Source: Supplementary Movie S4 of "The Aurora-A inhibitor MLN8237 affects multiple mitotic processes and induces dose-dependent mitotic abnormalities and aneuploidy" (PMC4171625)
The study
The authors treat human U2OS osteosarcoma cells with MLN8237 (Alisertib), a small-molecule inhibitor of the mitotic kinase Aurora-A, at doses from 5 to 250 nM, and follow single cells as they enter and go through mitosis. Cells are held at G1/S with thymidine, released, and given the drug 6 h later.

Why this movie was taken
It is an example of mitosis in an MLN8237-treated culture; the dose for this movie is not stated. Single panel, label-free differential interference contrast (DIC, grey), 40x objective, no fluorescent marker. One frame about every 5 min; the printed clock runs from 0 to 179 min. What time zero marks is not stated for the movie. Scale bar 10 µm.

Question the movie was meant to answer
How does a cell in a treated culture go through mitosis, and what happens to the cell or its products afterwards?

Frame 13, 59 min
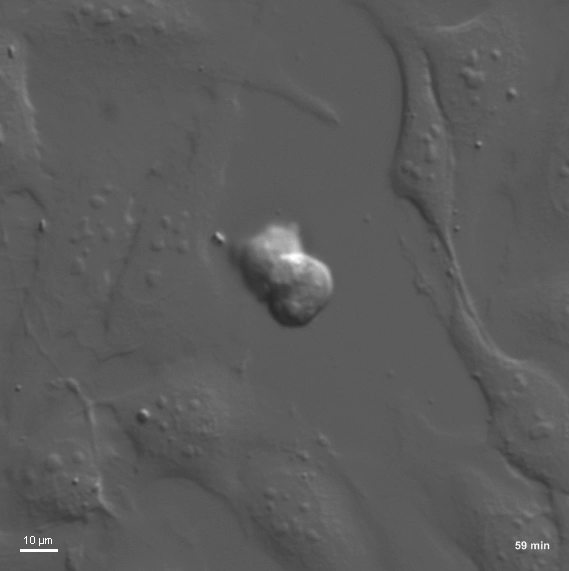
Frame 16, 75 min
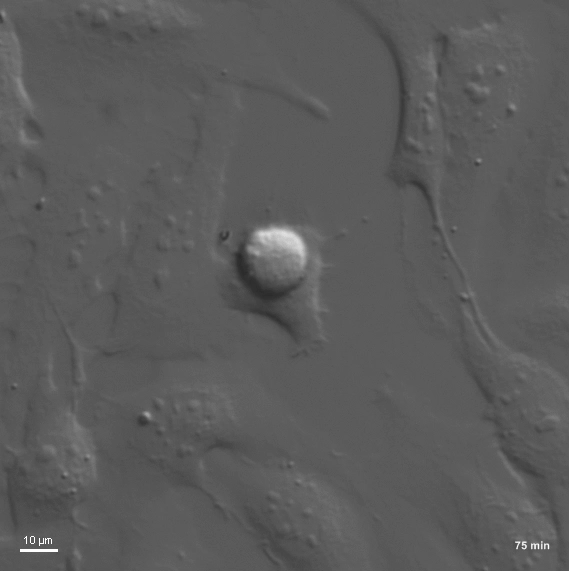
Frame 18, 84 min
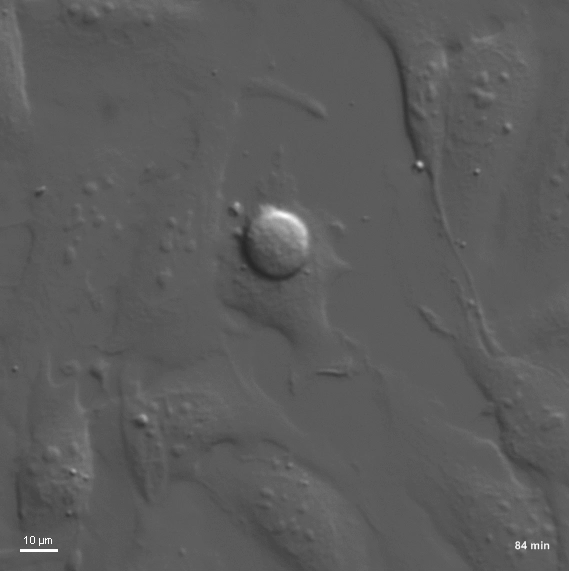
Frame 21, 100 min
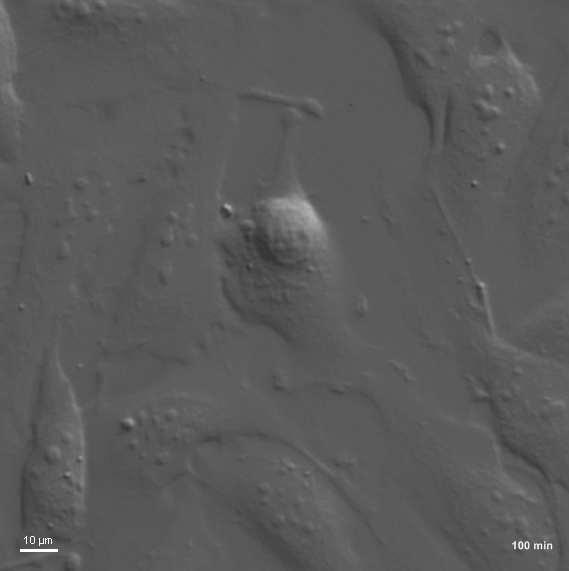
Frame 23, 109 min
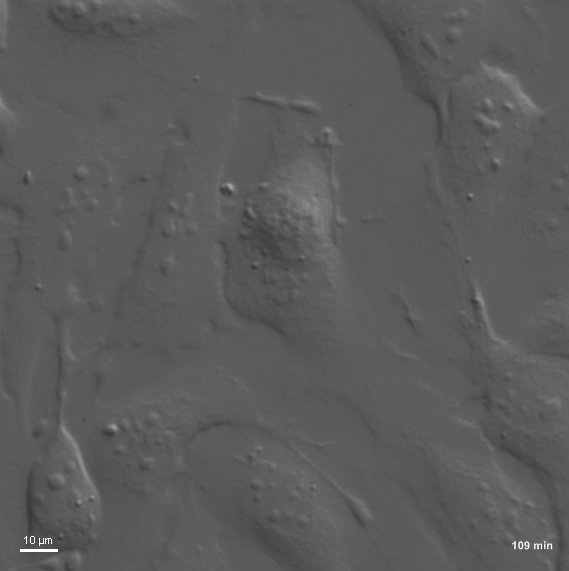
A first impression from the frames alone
Daughters emerge stacked: one stays a sphere on top while the other spreads beneath it. Seen: at 59 min one lobe is sharp and the other blurred. By 64 min they overlap, and from 69 to 89 min a sphere about 18 µm wide sits over an expanding thin sheet. Known: adherent cells usually keep the spindle near the substrate plane so that both daughters stay attached, and Aurora-A inhibition is reported to misorient spindles. Inference: the division axis was tilted out of plane although bipolar cleavage and exit went through without a long arrest. An orientation defect separable from spindle assembly or cytokinesis failure would be a mild, easily missed form of the drug effect. The dose is unstated and only one cell is followed.

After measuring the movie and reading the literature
Daughter cells stacked after a tilted division
In this one filmed cancer cell, the two daughters end up stacked: the lower one spreads at once while the upper stays a ball for about half an hour before settling beside it, and the source paper made the movie to show exactly this.

Three things cannot be tested here: the spindle angle of this cell, its dose, and whether the drug caused the event. There is no spindle label or z-stack, and only one division is scorable.

What is seen is clear. A cell growing on glass normally divides along the surface, leaving both daughters attached. Here the mother rounds up by 9-14 min and cleaves between 55 and 59 min. Two oblique lobes at 59 min overlap at 64 min, and from 69 to 89 min a ball about 16 µm wide sits over a sheet spreading beyond it. The ball flattens from 94 min, and two bordered cells remain to the end. The upper daughter starts to spread 25-36 min after the lower.

Projected area supports stacking. Two frames after the last round frame the pair covers 0.89 times the mother's area, whereas 2 of 2 DMSO divisions cover 1.28 and 1.40-1.54 times. Against it, at 59 min the pair is still partly side by side (1.04-1.09 times), so the tilt is oblique, and a texture measure did not confirm that one lobe is out of focus. No stack appears in the other three movies, which were chosen for other phenotypes; one DMSO daughter also spread 5-10 min before its sister.

The best explanation is a tilted bipolar division (about 90%). Riding over after an in-plane anaphase is the main rival; failed cytokinesis or an unrelated cell on top fit poorly.

The paper reports all of this. Its Movie S4 legend reads 'mis-oriented division phenotype', matching this file. The text gives about 15% of such mitoses at 5-20 nM and a frequent lag between re-adhesion of lower and upper cell, citing this movie. Figure 6 shows a second example, the dose response and spindle angles, measured from z-stacks; Figure 11 sets orientation apart as a low-dose defect. Much of the test the reader proposed was therefore already done.

Cause in this cell stays open. DMSO has about 6% mis-oriented divisions. The 45-50 min from rounding to cleavage is shorter than the paper's 65-110 min average for mis-oriented cells and compatible with the DMSO spread, so it fits 'no long arrest' but does not point to the drug.

The nearest other opened paper shows adhesion setting spindle tilt and unequal daughter attachment in HeLa; another cites Aurora A acting on orientation through NuMA. Nothing new remains except this cell's timing and area values. The first reader was right, and the finding is the movie's stated purpose.

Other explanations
1. In-plane anaphase, then one daughter rides onto the other while blebbing (about 8%). For: partly side by side at 59 min, 5 min gaps. Against: 0 of 2 DMSO divisions do it; authors' own classification. Needs a spindle or z-stack recording, unavailable.
2. One cell with a rounded body and a sheet, failed cytokinesis (about 1%). Against: two bordered cells to 179 min; no membrane or nuclear label, so a fine bridge is not excluded.
3. Focus artefact or unrelated cell on top (about 1%). Against: continuous history from one mother and later re-spreading.
Separate question, cause: spontaneous mis-orientation. Figure 6B reads about 6% in DMSO and about 14-18% at 5-20 nM, so roughly a third of such events in treated cultures would be expected without drug (inference). Not decidable for one cell.

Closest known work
PMC4171625 (source, opened): same movie, cells, drug and reading. Left as new: nothing beyond one-cell timing and area values.
PMC4949487 (passages opened): HeLa; adhesion sets spindle tilt (5.5 vs 9.7 degrees) and daughters can attach unequally; no Aurora inhibitor, no stacked daughters in the passages read.
PMC6240335 (passages opened): says Aurora A affects orientation through NuMA, citing Gallini 2016 and Kotak 2016; mechanism only.
PMC6203311 (Kotak 2016): not in the open collection, known by its title in a reference list.
PMC3226445 (not opened, search abstract): same drug and cells, spindle pole fragmentation, a different defect.

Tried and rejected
Local-variance segmentation caught only the bright DIC side. Circle fits outside frames 16-18 locked on wrong edges or were not relied on. Focus test at frame 13 inconclusive. First control mask clipped division A, repeated with a larger crop; there the main-movie masks at thresholds 7 and 9 picked up a neighbouring cell in frames 12-14 and are not used, threshold 9 for the main movie being taken from a check. Corner cell of main movie: clipped, unscorable.

